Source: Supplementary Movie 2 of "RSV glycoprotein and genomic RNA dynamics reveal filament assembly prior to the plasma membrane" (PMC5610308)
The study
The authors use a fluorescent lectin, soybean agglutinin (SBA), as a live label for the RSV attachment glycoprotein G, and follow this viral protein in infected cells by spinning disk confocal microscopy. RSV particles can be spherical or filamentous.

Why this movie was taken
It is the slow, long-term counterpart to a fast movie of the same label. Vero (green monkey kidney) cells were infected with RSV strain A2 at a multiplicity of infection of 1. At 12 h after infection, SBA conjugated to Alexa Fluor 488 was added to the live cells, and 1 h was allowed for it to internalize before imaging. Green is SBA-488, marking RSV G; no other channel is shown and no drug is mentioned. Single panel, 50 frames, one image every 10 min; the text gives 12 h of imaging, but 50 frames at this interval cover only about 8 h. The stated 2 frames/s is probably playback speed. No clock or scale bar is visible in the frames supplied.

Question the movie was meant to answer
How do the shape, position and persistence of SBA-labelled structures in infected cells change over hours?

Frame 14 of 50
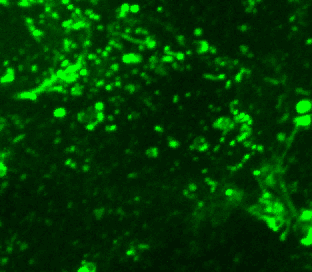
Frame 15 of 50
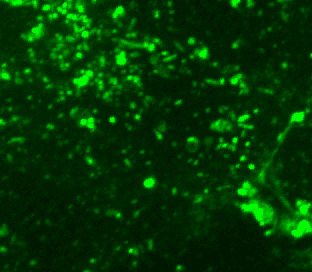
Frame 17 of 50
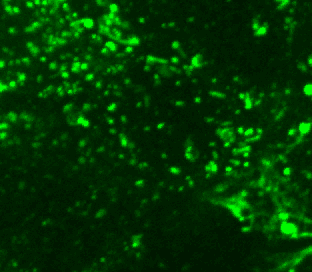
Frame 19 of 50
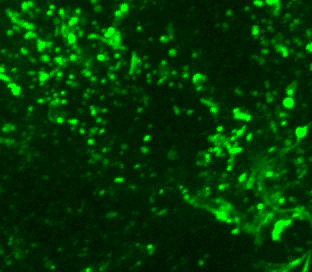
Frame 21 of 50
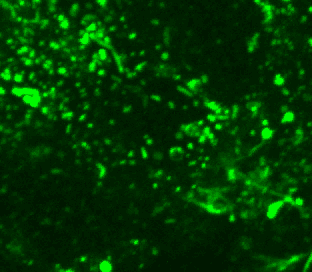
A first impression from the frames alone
Lasting G-labelled rods appear among the puncta hours after labelling, without a visible growth phase. Early G is mostly in round puncta. Rods become common from about frame 25 and dominate the central area by frames 36 to 50. The longest rod can be followed from about frame 26 at nearly constant length, and most others first appear already short and straight; none is seen lengthening steadily from a punctum. Many emerge inside the vesicle-rich region rather than at a visible cell edge. If they are filamentous virions, this would fit rapid assembly, or assembly in or from an internal G-carrying compartment followed by arrival in the imaged plane, rather than slow extrusion at the margin. Inference: 10 min sampling could miss rapid growth, and rods could enter focus preformed. Stable endosomal tubules remain possible.

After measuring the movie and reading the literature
Lasting RSV rods join the puncta, already reported
In one infected-cell field filmed for about eight hours, rods carrying a viral surface protein become more common and three that were tracked kept nearly the same length for over three hours, as the authors already report for filaments that matured from stretching vesicles.

Two limits come first. This is one field in one colour, so neither the content of the rods nor whether they lie inside the cell can be tested. And at one image per 10 minutes, fast growth is invisible.

Within those limits the first reader saw something real. Early on, the labelled viral protein G sits mainly in round vesicles; later, straight rods are common between the vesicle cluster and the cell junction. A strict detector that finds nothing among synthetic spots gave 2.3 rods per frame in frames 1-12 and 5.6 in frames 37-50. Against this, a cruder count shows no clear rise, and clipping and crowding both hide rods. Crowding is no lower in frames 25-36, when rods have already risen. Three of three usable tracks kept nearly the same length for over three hours: 38.8 +/- 1.1 pixels for the longest, medians of 19 and 20 pixels for two short ones. Those two did drift upward by 14-19%.

Three details need correcting. Puncta still outnumber rods overall. Elongated forms begin earlier: one line about 30 pixels long joins a bright vesicle in frames 11-17, and the long rod comes out of a bundle in frames 21-27. And the one rod examined at birth has a visible phase, from no clear object to a curved and then straight rod over frames 20-25.

The best reading is that RSV filaments form quickly and some then become stable. Movies 1 and 3 show lines on vesicles that change length in seconds, and the paper's fixed cells carry the label on F- and N-positive filaments by 24 h. Growth at the membrane above the vesicles is about as likely and would look alike: a referee raised G joining filaments made by other proteins, and cryo-tomography finds assembly at the plasma membrane.

None of this is new. The text says of this movie that filaments extended 'within a single frame' and that some 'persisted for a long period of time'. Fig. 6c crops two of them, and Supplementary Fig. 2 prints this field with arrows on the rods and cross-sections at start and end. The nearest independent study saw filaments arise from puncta at about 16 h with gradual growth, and its marker stayed on most of them for an hour or more. What is left is a length trace for three rods. No other movie of the paper is long enough to repeat it.

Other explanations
1) Filaments assemble at the upper or lower plasma membrane and overlie the vesicles; recycled G is added. For: cryo-ET places assembly at the membrane; referee 2 proposed G joining filaments made by other proteins; late G is near the membrane. Against: an early line is joined to a bright vesicle (1 example). About 45%; it overlaps with rapid formation and cannot be separated here.
2) Preformed rods move into focus or into the field. For: strong early motion; sharpness changes early. Against: the rise goes on after sharpness is level at 0.15-0.16. No z data in the movie; stacks were taken (0.2 um) but whether Movie 2 is a projection is not stated. About 15%.
3) Early saturation or crowding hides rods. For: x3 clipping and crowding both cut detection. Against: frames 13-24 are also low and frames 25-36 are just as crowded. A contributor; about 10% as main cause.
4) Endosomal tubules without virus. For: flexible tubule-like lines in Movies 1 and 3. Against: 3 of 3 tracked rods near-constant for 3-4 h; filaments positive for F and N in sister samples. About 10%.
5) Slow growth. For: +0.11 and +0.18 px/frame in two short rods. Against: 0.035 in the longest; fit error and falling background could give the drift. Not excluded for untracked rods.

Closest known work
Nearest: PMC5610308 (source, opened): same movie, observation and interpretation. Left as new: only a length trace for three rods and a count over time. 
PMC5358342 (opened, passages): live HeLa, cavin-1-EGFP; filaments from about 16 hpi, from puncta through a 'filament seed', growth by puncta added at the ends, then cavin-1 stays on most filaments 1 h or longer. Same onset, punctate origin and stability; differs in marker, cell type, a resolved growth phase at 2 min sampling, and assembly placed in caveolar membranes. 
PMC6116276 (opened, passages): cryo-ET shows initiation, elongation and scission at the plasma membrane and says this differs from the source. 
PMC9262236 (opened, passages): live RNP transport; calls the assembly site debated. 
PMC3396619 (abstract opening only): filaments at the cell surface, independent of cytoskeleton. 
PMC1920244: not available.

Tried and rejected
Crude shape counts: no clear rise in rods; merged and saturated puncta pass as elongated. Oriented filter: 18-22 false hits on spots alone, rejected. Fourth rod track: jumped to the long rod, dropped. Backtrack of the long rod before frame 28: merges with the bundle (50 px), not one rod. Automatic length of Filament 2 at frames 20-21: caught mixed dim objects, not used. Late rod alignment (order 0.66 in frames 37-50 against 0.14-0.33 before): inflated by recounting the same rods, not claimed.

